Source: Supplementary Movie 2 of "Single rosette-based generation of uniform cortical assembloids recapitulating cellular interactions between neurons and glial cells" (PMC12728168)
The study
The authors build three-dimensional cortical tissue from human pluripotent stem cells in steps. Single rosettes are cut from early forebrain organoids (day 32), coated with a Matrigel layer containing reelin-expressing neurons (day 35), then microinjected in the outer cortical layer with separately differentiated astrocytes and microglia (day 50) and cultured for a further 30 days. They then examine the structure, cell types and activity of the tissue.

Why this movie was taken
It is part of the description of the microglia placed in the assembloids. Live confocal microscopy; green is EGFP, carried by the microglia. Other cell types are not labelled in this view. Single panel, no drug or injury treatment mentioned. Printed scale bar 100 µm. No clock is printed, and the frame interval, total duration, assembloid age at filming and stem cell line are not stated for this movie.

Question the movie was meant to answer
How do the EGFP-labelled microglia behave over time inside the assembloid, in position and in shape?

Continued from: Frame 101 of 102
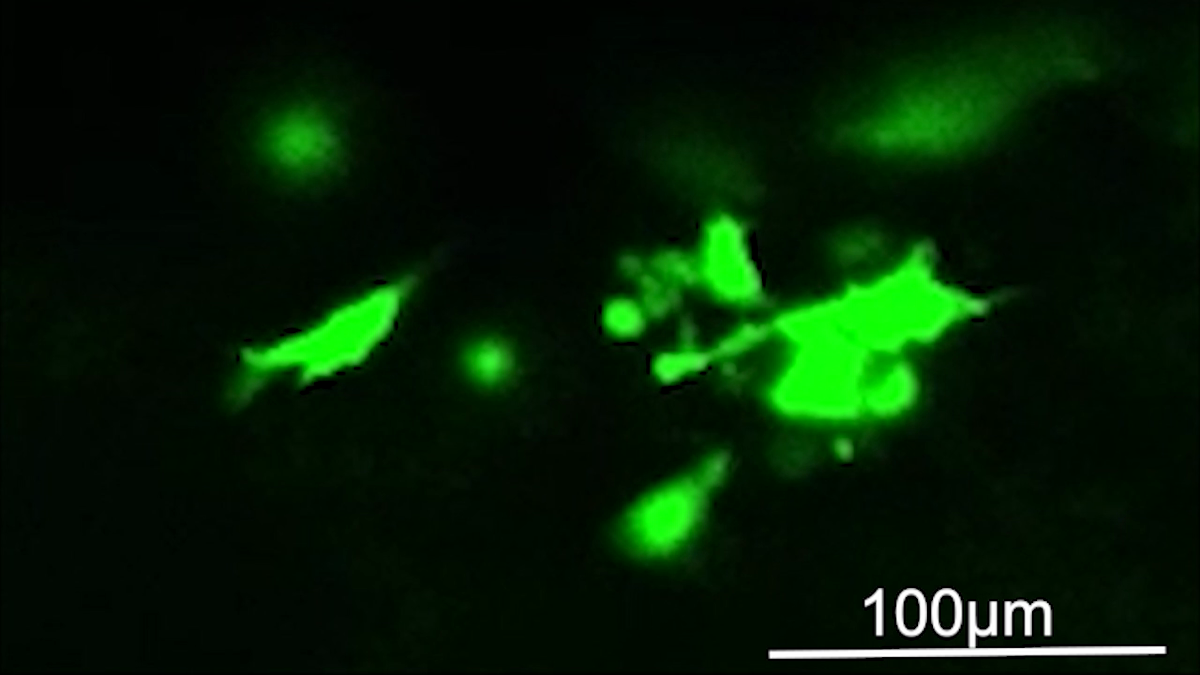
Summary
Microglia are macrophages that sample tissue by remodelling their actin cytoskeleton, either from an anchored body or while crawling. Cytoplasmic EGFP shows both modes here; times are frame numbers because the interval is unknown, and frames repeat in pairs, giving about 50 distinct time points.

By frame 21, one stretched cell had extended its front about 33 µm and drawn in its rear by about 11 µm. Its rear kept retracting to frame 55, and the cell then mostly probed and shifted cytoplasm, its centre ending about 35–40 µm from its start. This order suggests actin-driven extension followed by myosin contraction, though neither was imaged.

The largest microglia stayed anchored throughout, exchanging lobes for a foot, a curled finger and, by frame 101, a 30 µm clubbed process. Its smaller neighbour separated from it by frame 21, then repeatedly changed shape and ended as a cone beside a lacy network. A body joined to the large cell's foot around frame 41 detached by frame 55, crawled about 25 µm by frame 77, rounded, and sent a process back by frame 101. The compact round profile kept its shape while shifting about 7 µm.

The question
The microglia are dynamic inside the assembloid: they reshape continually, while relocation is intermittent and differs between cells. The stretched cell's step (frames 3–21) and rear retraction (to frame 55), and the separated body's crawl (55–77), show movement. The large cell shows remodelling without travel (frames 3–101).

The movie answers the question partly. Shape change and displacement are clear for a few cells, but speed cannot be calculated, depth movement is unresolved, and saturated EGFP hides borders. Unlabelled tissue means that surveillance, contact with neurons and engulfment are not shown. The mostly thick, sparsely branched shapes could reflect immaturity or activation, but shape alone cannot decide. In another human system, microglia in sliced organoids became ramified with stationary somata, while precursors added to uncut organoids stayed amoeboid (PMC12606696), so the host tissue's condition may also matter.

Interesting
1. A body left the large cell's foot (frames 41–55) and crawled away. It is most likely a second microglia that had been touching or overlapping; a motile fragment or unseen division remains possible. Moderate confidence. A nuclear reporter, membrane label and faster z-stacks would distinguish these.

2. The large cell's finger curled around a dim pocket, nearly closing a ring (frames 77–89), but the pocket then reopened beside the finger's base (frames 91–101). This could be an abandoned phagocytic cup, or an arm folded on itself or wrapped around a neighbour. The curling is clear; the reopening makes completed uptake unlikely. Labelled neurons or pH-sensitive cargo, with lysosomal staining afterwards, would test for engulfment.

3. Neighbouring microglia separated, then reached back toward one another (frames 77–101). In retinal tissue, modelling from measured movements suggests that contact between neighbours helps space microglia, though the mechanism was not known (PMC8608893). This may be similar mutual sensing; chance or a shared local cue could also explain it. Low confidence, from few cells. Two-colour microglia, tracked in three dimensions against randomised reach directions, would test it; blocking P2RY12 would probe an ATP/ADP cue.

